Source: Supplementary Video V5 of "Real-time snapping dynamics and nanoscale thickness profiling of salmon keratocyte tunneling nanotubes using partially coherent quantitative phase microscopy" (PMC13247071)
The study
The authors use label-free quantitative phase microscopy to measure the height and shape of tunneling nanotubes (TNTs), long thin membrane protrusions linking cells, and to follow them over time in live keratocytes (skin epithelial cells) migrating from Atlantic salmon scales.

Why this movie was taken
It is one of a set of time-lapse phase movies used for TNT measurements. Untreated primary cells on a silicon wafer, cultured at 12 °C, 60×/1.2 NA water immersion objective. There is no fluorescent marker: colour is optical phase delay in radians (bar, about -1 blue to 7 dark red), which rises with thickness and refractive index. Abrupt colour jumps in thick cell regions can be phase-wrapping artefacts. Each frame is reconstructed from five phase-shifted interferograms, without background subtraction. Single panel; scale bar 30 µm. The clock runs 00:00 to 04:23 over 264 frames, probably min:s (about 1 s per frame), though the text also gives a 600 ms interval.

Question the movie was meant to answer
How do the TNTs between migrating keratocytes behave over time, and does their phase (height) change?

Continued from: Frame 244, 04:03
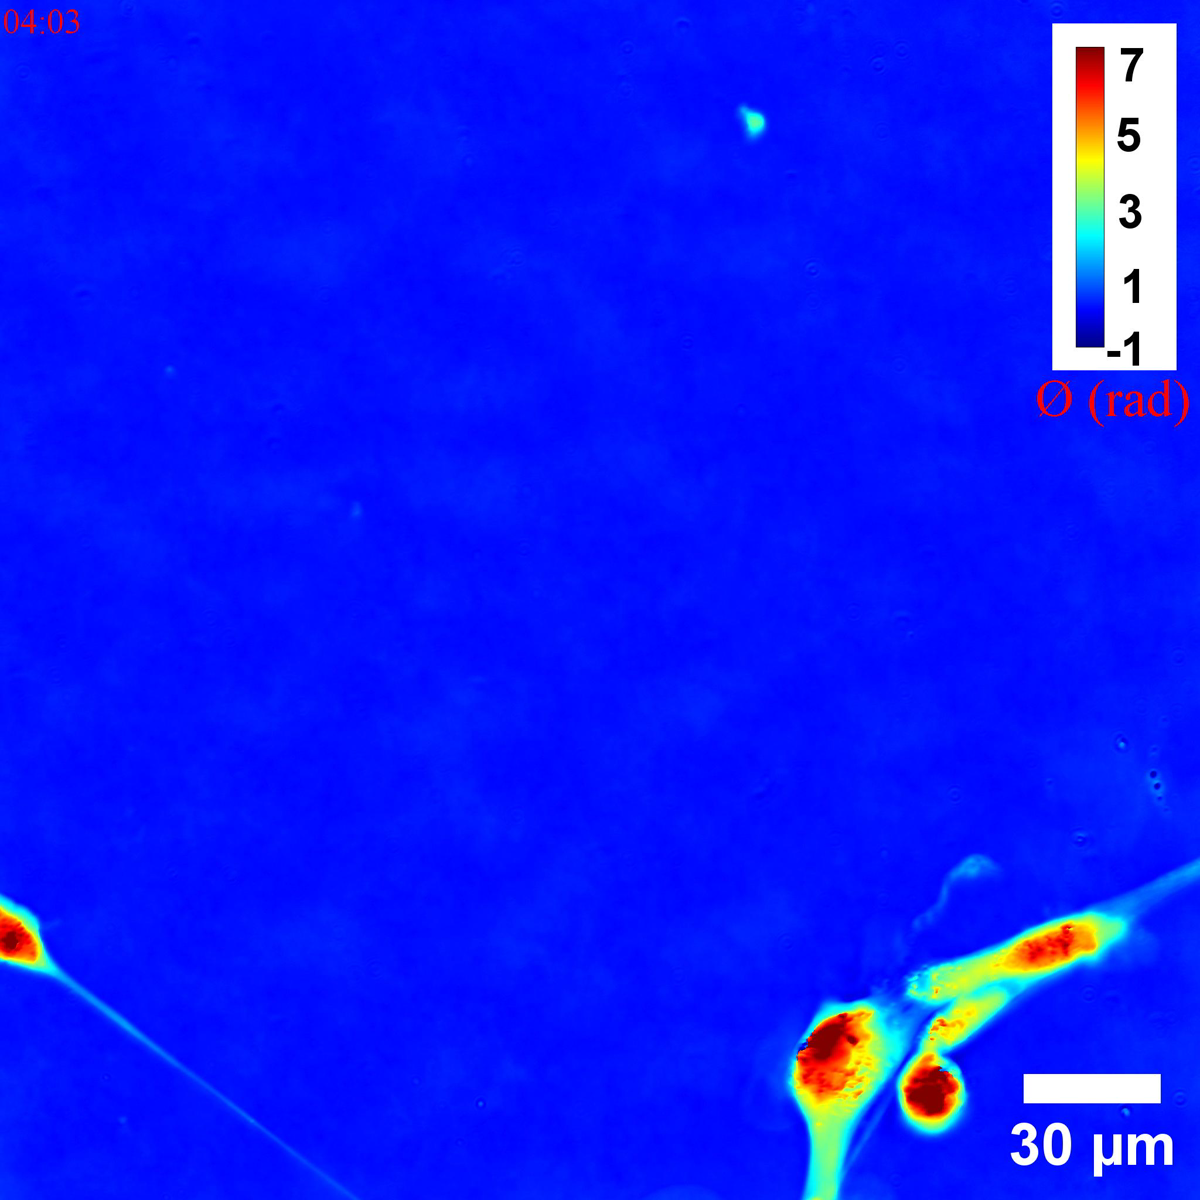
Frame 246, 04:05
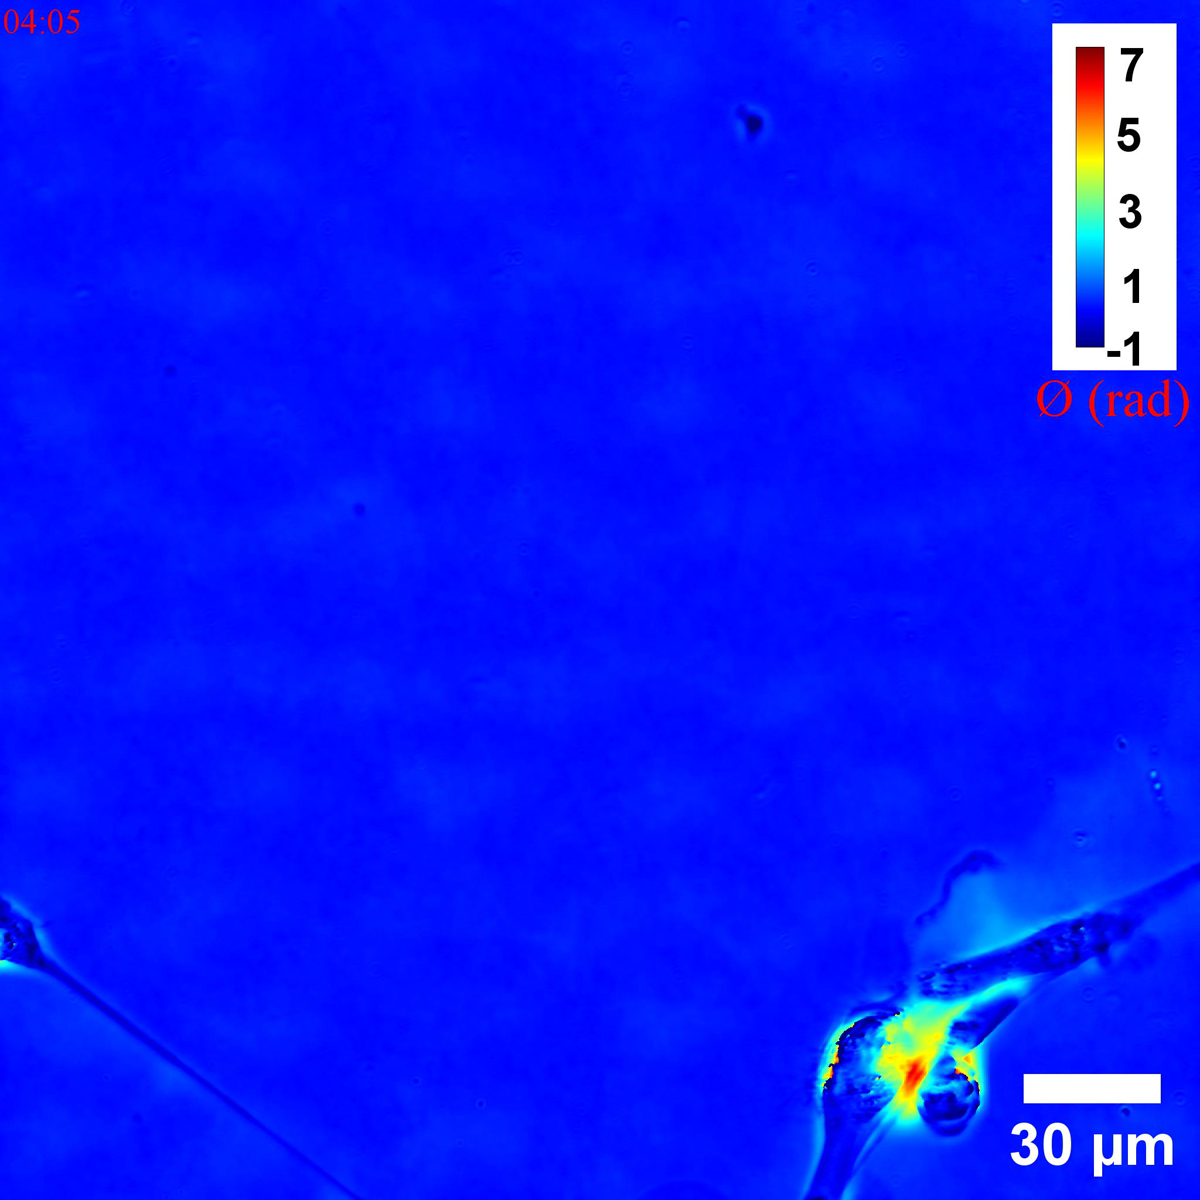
The far cell's body swings about 5-6 µm toward the rounded cell while its neck lags and tilts, so its outer flank has probably let go and it is being pulled by the cells beside it or by its own contraction. The rounded cell shifts about 4-5 µm the same way and the thick cell recoils another 2-3 µm, while the ruffle loop stays put. The shared direction supports tension passing through this group, as I suggested for the thick cell's earlier towing, though no contact is proved.

Phase says nothing about thickness now. It drops in one second in every cell, the neighbour's tail and the stationary nodule, and rises in the gap between the far and rounded cells. That is a failed reconstruction like the one at 00:34, so neither emptying nor a surge of material between cells is indicated. Granular texture persists in the thick cell, and the neighbour's tail remains attached and straight.

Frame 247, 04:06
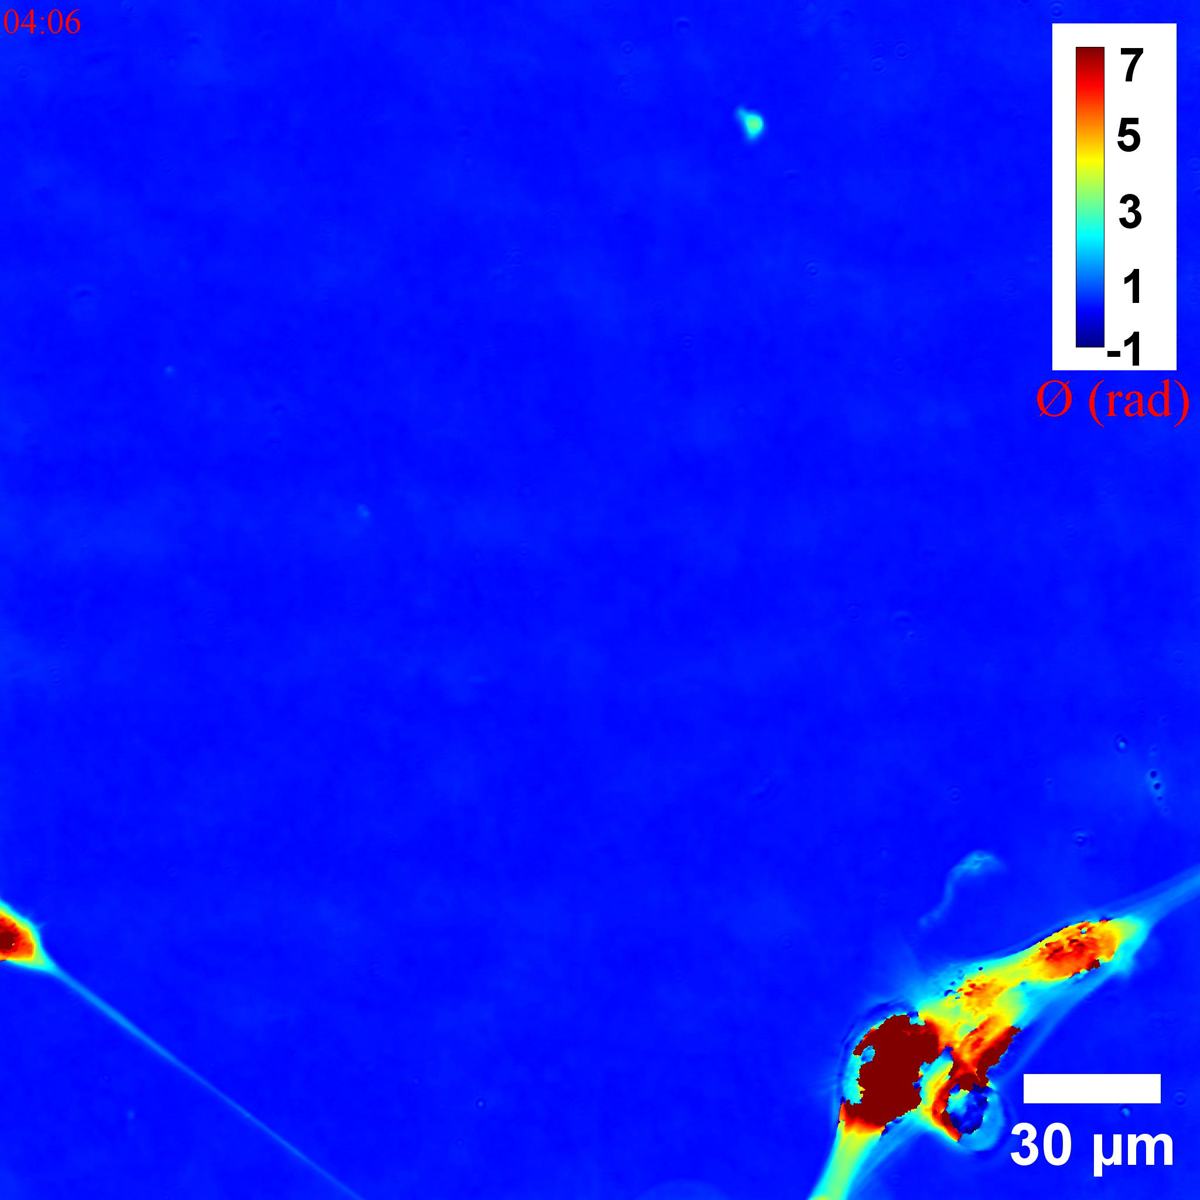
The group beside the former bridge keeps recoiling now that phase is readable again. The far cell's outer flank moves another 4 µm or so toward the rounded cell, which shifts about 4-5 µm the same way, while the far cell's neck near the field edge hardly moves. The thick cell follows by only 1-2 µm. The old ruffle loop and the nodule stay put, so this is cell movement. Its speed fits elastic tension released by failed adhesion, probably with myosin contraction, better than crawling.

The phase of the thick cell's core returns to about 5.5-6 rad and the neighbour's tail reads as before, still attached, so the drop a second earlier was a failed reconstruction. The far cell is above 7 rad across most of its body, consistent with staying contracted, though jagged borders there and low values inside the rounded cell suggest phase wrapping. Intermediate phase now runs continuously between the thick and far cells, which supports contact or overlap through which tension could pass, but does not show fusion.

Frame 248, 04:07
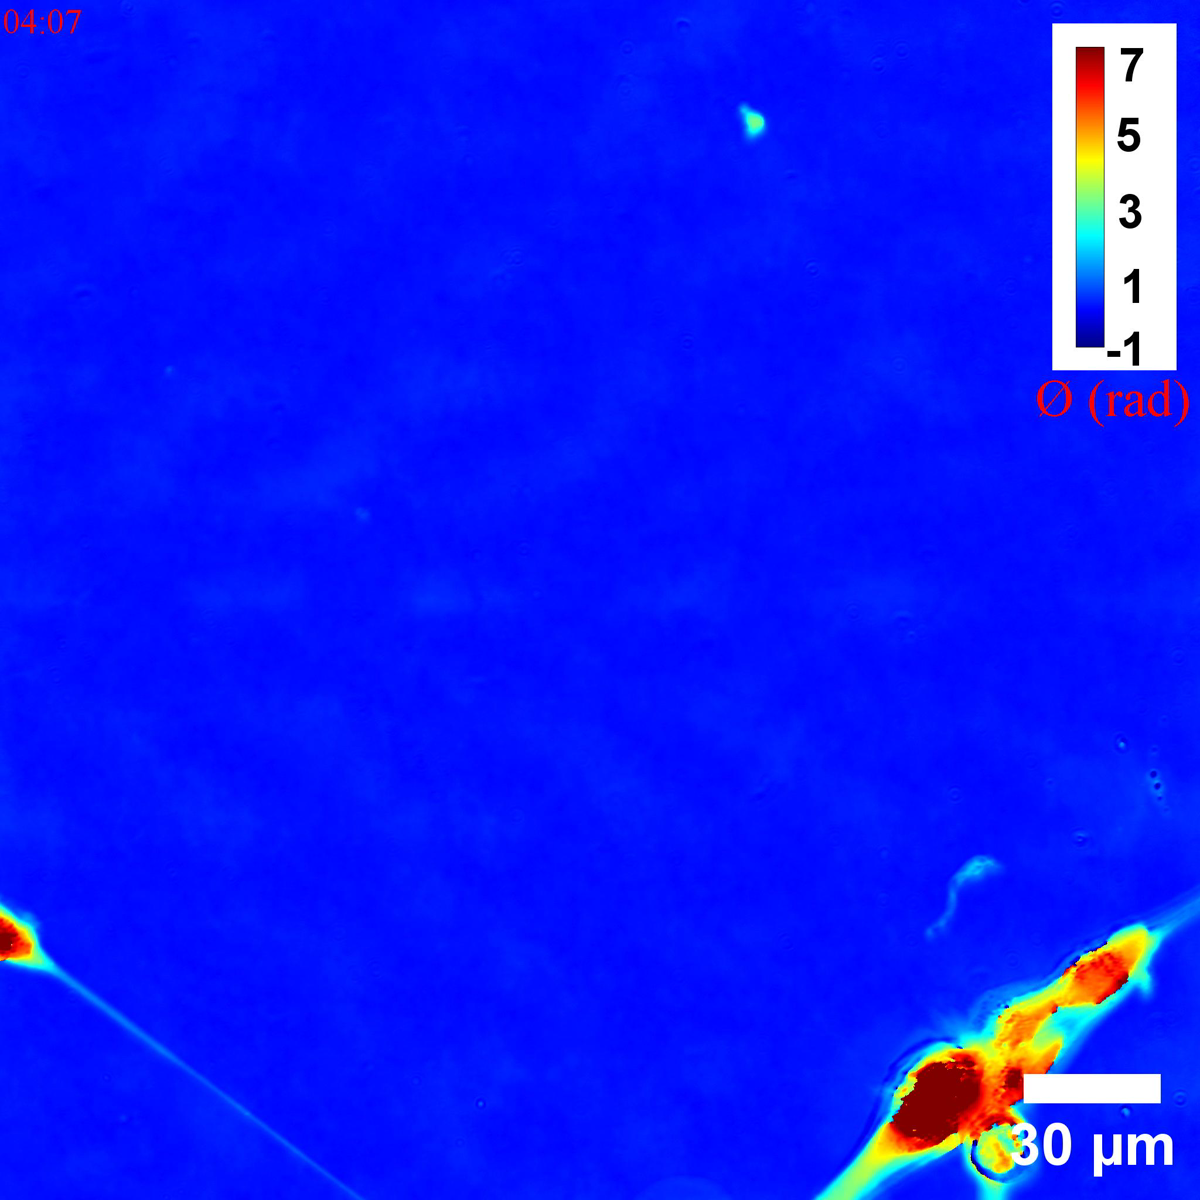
The joined cells snap into line between their two ends, as expected when an outer adhesion fails and stored tension is released. In about a second the far cell's body jumps roughly 12 µm, about three times its shift a second earlier, the rounded cell moves about 10 µm, and the thick cell's core moves 6-7 µm. The far cell's neck and the thick cell's tapering process hardly move where they leave the field. The bent chain between them becomes nearly straight, so both ends are probably anchored out of view. The ruffle loop and nodule stay put. This is too fast for crawling, and the cells move together without separating, which strengthens the case for mechanical coupling through their contacts.

The far cell elongates along this line as its area above 7 rad shrinks; stretching may contribute, but phase wrapping could too. The rounded cell's interior jumps to about 4-5 rad, confirming that its earlier low values were unreliable, and a stalk now trails from it out of view.

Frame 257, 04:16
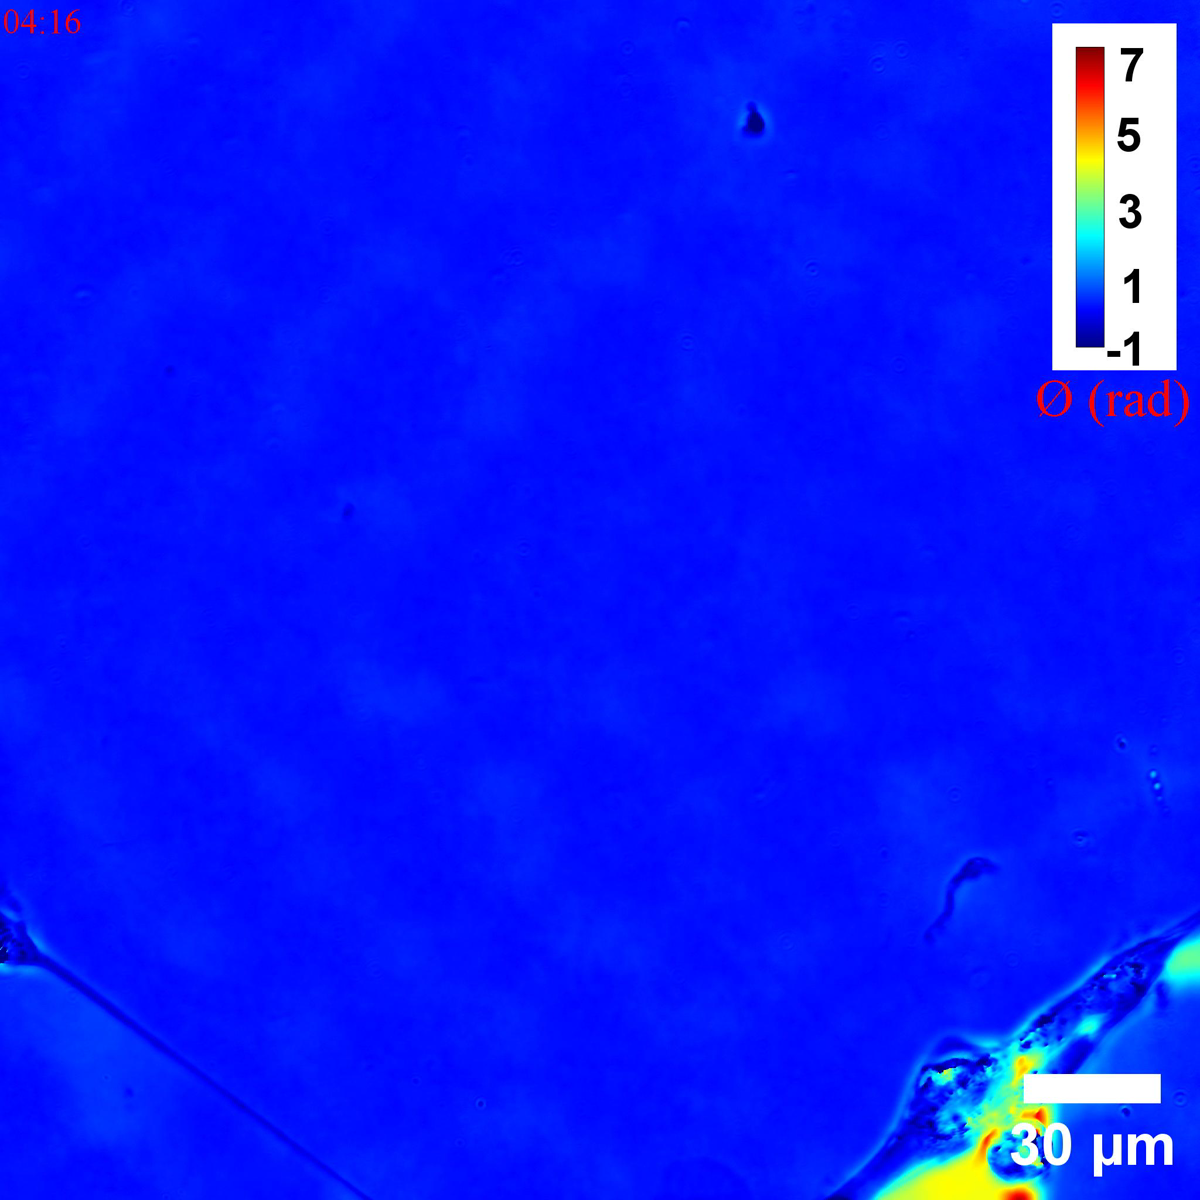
The joined cells settle after their recoil, still pulled straight between their anchored ends. The far cell and the thick cell each move only about 4 µm more along the line, mostly in the first 1-3 s, and the chain then nearly stops. Slowing like this fits stored tension being spent against internal and adhesive drag. Until 04:14 the thick cell's core holds near 6 rad and the far cell keeps a smaller core above 7 rad, so both remain contracted, with little sign of respreading beyond a thin membrane bump on the far cell's former bridge side.

The rounded cell reads above 7 rad again from 04:08, so my 4-5 rad value at 04:07 was itself unreliable, probably because the cells moved during acquisition.

At 04:16 phase inverts in the nodule, the ruffle loop and the neighbour's tail together, and a high-phase patch appears beside the far cell's neck. This is another failed reconstruction, not released cytoplasm. Outlines persist, and the tail remains straight and attached.

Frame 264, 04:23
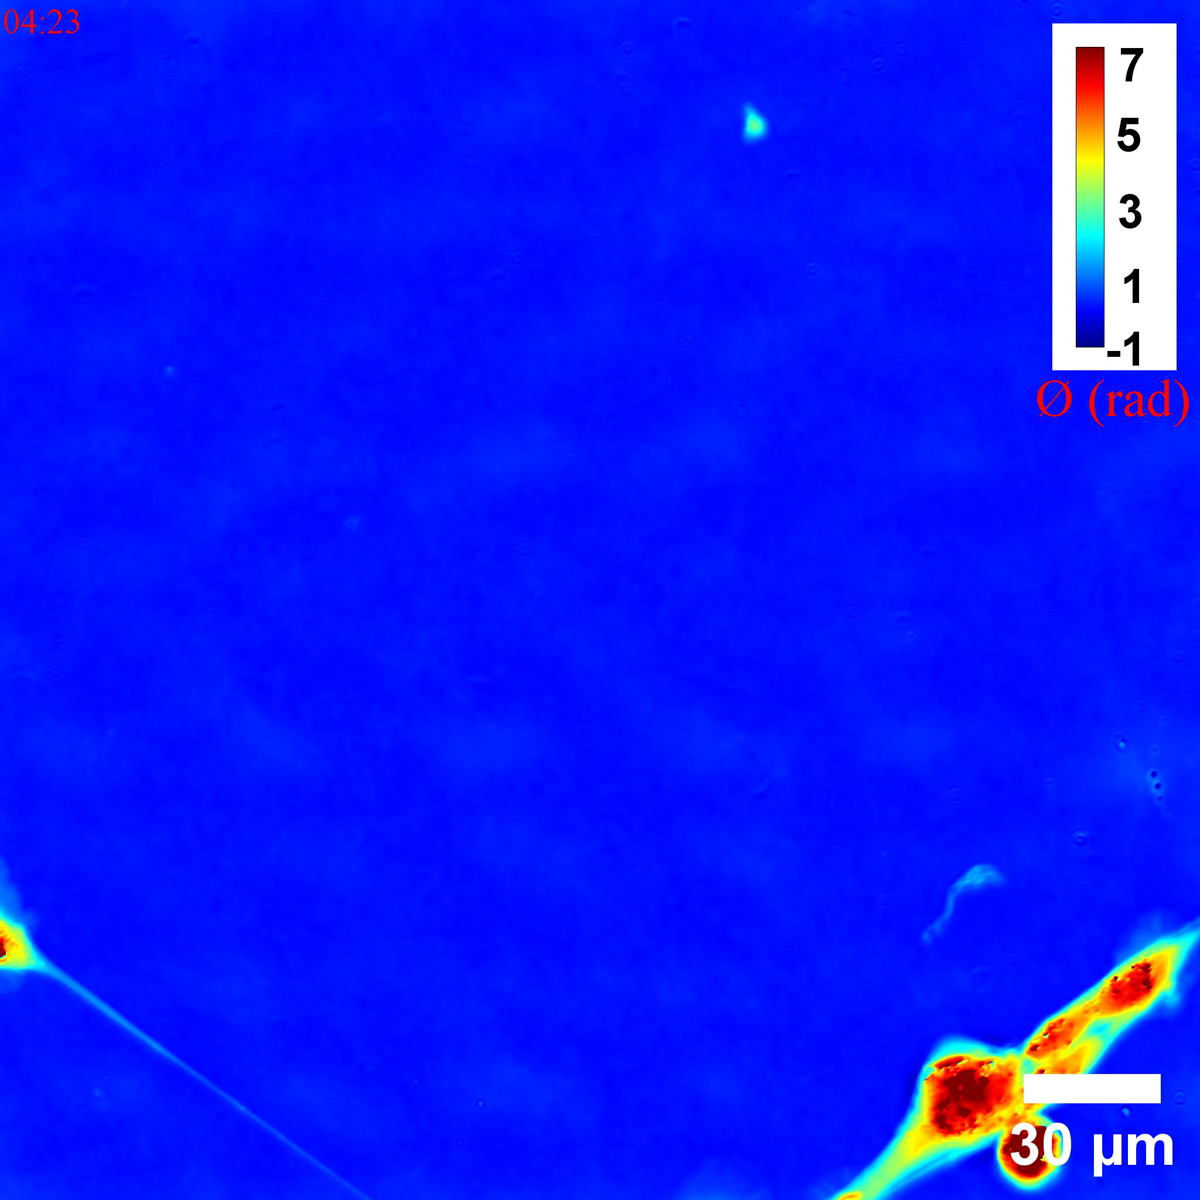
The joined cells end the movie nearly still, held straight between their anchored ends, so their recoil has largely run its course. Over seven seconds the far cell and the rounded cell hold position and the thick cell's core shifts by at most about 2 µm, while the old ruffle loop and the nodule stay put. From 04:17 the far cell again reads above 7 rad in its core and the thick cell about 6-7 rad, so both probably remain contracted. The phase inversion at 04:16, which recurs for one second at 04:21, was a failed reconstruction in both cases.

The far cell keeps its thin membrane bump on the former bridge side but does not visibly extend it, and no new bridge forms. The neighbour's tail stays attached and straight, probably still under tension.

Across the movie, the bridge lengthened almost entirely between its bead and the far cone, and that part thinned from about 1.5 to 0.3 rad above background before it snapped, while the bead and spindle kept most of their phase. That fits a membrane link loaded mechanically by moving cells and failing where it thinned most, with no demonstrated transfer of contents.

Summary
Keratocytes crawl by actin-driven lamellipodial spreading, while adhesion and probably myosin contraction build tension in the thin membrane links between them. At 00:00 a bridge about 220 µm long joined a cell cluster to a far cell. It carried a dense spindle, probably a stretched cell, and a shallow swelling about 105 µm beyond it. As the cluster withdrew, spindle, thread and swelling were hauled about 75 µm toward it as one piece, and by 02:22 the segment from spindle to far foot had lengthened by roughly 20%, nearly all of it between swelling and far cone. That part thinned steadily and broke between 03:22 and 03:24; the spindle jumped about 20 µm and the far cell resorbed its stub. An unconnected neighbour, probably two keratocytes in tandem, collapsed at the front at about 00:40 and 01:47 and respread each time; its rear body contracted at 03:46-03:49, its tail still attached. The thick cell beside the far foot contracted at 01:47 and 03:53-03:57. At 04:05-04:07 the cells beside the former bridge recoiled into line, staying compact to 04:23.

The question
Yes, the bridge's phase changes, and in one place. It behaves as a tensed link: it is drawn out and pivots as cells move, then snaps and recoils. Between swelling and far cone its length grew from about 44 to 79 µm by 02:22, and its phase 25 µm beyond the swelling fell from about 1.5 to 0.3 rad above background by 03:21. Phase integrated across the thread fell about tenfold, more than this lengthening alone would give, so material probably also drained into thicker parts. Between spindle and swelling the thread held near 0.6 rad until about 02:50, then fell to about 0.4. The swelling stayed at 1.1-1.6 rad, so this is not a general loss of phase. In kidney cells, nanotubes lengthening faster than about 0.5 µm/min tend to break (PMC9551289); this one lengthened by more than 10 µm/min, if the clock is min:s. Drops or inversions at 00:34, 04:05, 04:16 and 04:21 are failed reconstructions, and a two-second rise in the far cell at 03:51-03:52 is not a contraction. Transfer of contents, actin content and open ends are not shown, and the moment of breakage is not resolved.

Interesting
1. Two separate cells, the neighbour's front cell and the thick cell, contracted within about two seconds of each other near 01:47 and relaxed together by 02:22. At 03:46-03:57 the neighbour's rear body and then the thick cell contracted several seconds apart, and the collapse at 00:40 had no abrupt partner in view. Debris on the substrate shows no stage jump, but a hidden link, a diffusible signal or chance all remain possible. Confidence is low. Calcium imaging over a wider field would test it.

2. The neighbour's front core rose to about 6.5-7 rad in seconds from 00:40 and 01:47, then eased over tens of seconds as its fan regrew. This suggests cycles of adhesion failure and respreading. I am fairly confident of the shape change, less of its cause, and two collapses do not establish a rhythm. Traction force microscopy with paxillin and myosin reporters, plus myosin inhibition, would test it.

3. The swelling kept its spacing of about 100 µm behind the spindle for over three minutes, and the thread between them moved at the spindle's speed. This argues that the spindle was pulled with the thread rather than crawling along it, while the nodule, left behind after the break, was probably stuck to the substrate. Keratocytes lacking substrate adhesion do bridge other cells in fish-scale sheets (PMC8918985), so the spindle may be such a cell. Confidence is moderate; cargo remains possible. Nuclear and membrane labels, and laser cutting on either side, would distinguish these.

